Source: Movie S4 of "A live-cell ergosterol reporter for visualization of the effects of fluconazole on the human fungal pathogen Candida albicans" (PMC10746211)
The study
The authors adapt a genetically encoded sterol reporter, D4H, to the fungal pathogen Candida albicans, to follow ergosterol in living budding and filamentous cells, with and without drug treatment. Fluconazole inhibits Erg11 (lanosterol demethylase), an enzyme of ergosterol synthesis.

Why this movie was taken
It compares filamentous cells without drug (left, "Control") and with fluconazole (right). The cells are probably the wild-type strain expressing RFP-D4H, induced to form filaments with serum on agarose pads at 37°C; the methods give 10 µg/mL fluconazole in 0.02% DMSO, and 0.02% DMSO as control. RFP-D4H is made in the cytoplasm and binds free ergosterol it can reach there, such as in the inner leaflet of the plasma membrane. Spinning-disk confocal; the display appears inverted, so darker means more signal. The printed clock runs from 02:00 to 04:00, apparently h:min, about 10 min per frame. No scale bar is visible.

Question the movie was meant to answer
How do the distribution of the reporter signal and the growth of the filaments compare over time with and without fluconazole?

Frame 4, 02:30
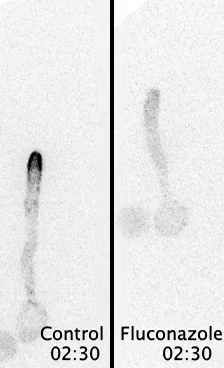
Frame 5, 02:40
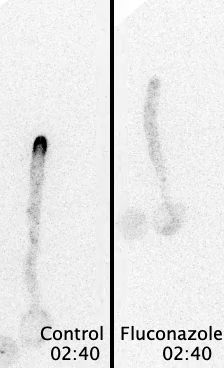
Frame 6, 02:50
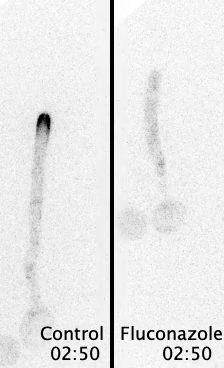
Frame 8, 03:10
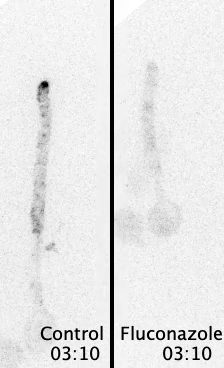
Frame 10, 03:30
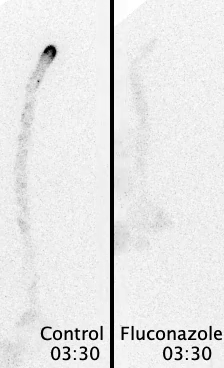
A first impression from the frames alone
Apical ergosterol cap weakens and partly recovers just after a boundary forms at the filament base. Seen: a sharp reporter boundary with a dense rim crosses the basal filament at 03:00. By 03:10 the RFP-D4H cap has shrunk to a small patch and extension is slower. By 03:30 the cap lines the dome again and growth has picked up. Established: some of the Mlc1 at the tip moves to the septum during hyphal division and later returns to the tip (PMC4767323). Inference: septation may briefly compete with the tip for sterol-bearing membrane, so accessible sterol would follow the division cycle. The background does not describe this. It is one event in one cell, and focus may have changed.

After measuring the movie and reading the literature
Hyphal tip sterol dips as a boundary forms
In both untreated Candida albicans filaments that could be followed (2 of 2), the ergosterol-reporter cap at the growing tip dimmed and growth slowed around the time a presumed dividing wall appeared near the base, and the cap then partly or fully recovered, though no marker proves the wall and two cells cannot prove a link.

Tests missing or unfavourable first. No septin or wall marker exists in these movies, so septation is inferred. Only two untreated hyphae can be followed. The frame-by-frame link between boundary contrast and cap signal is negative in both but not significant (circular-shift p 0.09 and 0.12). A second cap fall in Movie S4 has no boundary that I could find.

Within those limits the observation holds. In the untreated hypha of S4 the reporter cap loses 37% between 03:00 and 03:10 (31.1k to 19.7k) and climbs to 28.5k by 03:30; excess over the shaft recovers only in part. A boundary with a bright rim appears at the base at 03:00. Excess cap signal was already falling then, so the events overlap rather than follow strictly. Extension dips to 13.9 px per 10 min and returns to 20.3.

Movie S2 shows the same in its one trackable hypha. Boundary contrast peaks at 01:15, where the cap is lowest (4592, 3.3 SD below the other ten frames) and extension smallest, about 3.5 px whatever tip threshold is used. The peak brightness is back one frame later, but the excess signal needs about 25 min. So 2 of 2 untreated hyphae show the coincidence.

The fluconazole hypha adds something the first reader did not use. Its cap has gone by about 02:30, yet it too slows, from 11-12 px to 7.4, 5.7 and 3.0 px per 10 min, as a basal gap becomes visible, and returns to 11.8 px. Three of three hyphae slow at this stage, one without a cap. Loss of the sterol cap is therefore not needed for the slowing, and a shared upstream cause is likelier.

That cause could be diversion of the tip's growth machinery: Mlc1 is reported to dim at the tip and move to the septum in this organism (PMC4767323). The reader's idea, competition for sterol-bearing membrane, is not shown. S2's shaft brightens (283 to 387 per px) but S4's barely changes (609 to 620), and no transfer to the septum was measured. Focus change is not fully excluded, though the movies are maximum projections.

The paper says the sterol stays at the tip persistently and also appears at division sites. It prints the small-cap frame (Fig 2C) without comment; Fig 1B ends earlier. Figs S1-S4 could not be opened. What is left as new is that a sterol reporter cap shares the dip known for Mlc1. One-minute z-stacks with D4H and a septin, over many septations, would decide it.

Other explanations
1. Coincidence with spontaneous cap fluctuation, about 20%. For: only two events, selected after seeing them; S4 frame 12 falls with no boundary seen; S2 frame 14 dips slightly; S2 frame 18 also has slow extension (about 5 px); neither shift test reaches 0.05. Against: largest one-frame cap fall lies in the boundary window in both.
2. Focus or tip leaving the imaged depth, about 12%. For: the S4 shaft narrows. In S2 the shaft brightens in one step, 283 to 387 per px, and stays up, which could be a depth change. Against: both movies are maximum projections by their legends; S2 mother brightness and noise do not change; extension also slows.
3. Slow growth alone shrinks the cap, septation irrelevant, about 8%. For: the two coincide, and order is unresolved at 5-10 min. Against: extension into S4 frame 5 was slow (15.9 px) without cap loss.
4. Bleaching or display scaling: explains the long decline, not recovery; S4 background is steady at 241-244.

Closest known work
PMC4767323 (opened, passages), nearest: same organism, Mlc1-YFP at the Spitzenkorper dims temporarily while part streams to the septum, and returns after closure. New here: the membrane-sterol reporter cap, not only a motor light chain, also dims around a basal boundary, with a slowing of extension (the passages I read do not report slowing).
PMC9797089 (opened, passages): same laboratory, D4H and filipin at the wild-type apex; in drs2 mutants active Cdc42 and Mlc1 are not kept at the tip after the first septin ring. No D4H time course through septation in the passages read. It also reports osh4 hyphae with reduced sterol tip polarization that grow normally, consistent with sterol not driving the slowing.
PMC7265315 (opened, passages): fission yeast D4H is homogeneous or slightly depleted at growing poles and cleared at the division site shortly before division; different pattern.
PMC4371639 (opened, passages): Spitzenkorper position not perturbed by presumptum formation; position, and an earlier stage.
PMC8546852 and PMC8942462 (opened, passages): nothing on this found.
Vernay 2012 (PMC3514036, phosphoinositide gradient) is cited in the strain table but was not opened.

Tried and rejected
- First S4 tip tracers jittered (a check misplaced the frame 6 tip, cap 11.1k spurious); replaced by distance from the basal boundary and checked over thresholds and tip placements.
- S2 brightest-spot search picked up other spots.
- Circular-shift test of boundary contrast against cap: negative in both cells but not significant.
- A claim that the shaft brightens in both cells was dropped: clear in S2 per px (shaft median fell 21 to 18), not robust in S4.
- A claim that the S2 cap recovers fully within 5 min was dropped: the peak does (92 to 215), but excess signal is 2972 at frame 17 and passes its pre-dip 5072 only at frame 21.
- The automatic fluconazole tip trace is wrong from frame 10 on and was used only to frame 9; frame 7 of that panel is dim overall.
- No second septum found in S4 frames 12-13.
- Ten literature searches returned no report of a sterol dip at hyphal septation.
Not possible here: septin or wall marker, z-stacks, 1-min sampling, more cells.

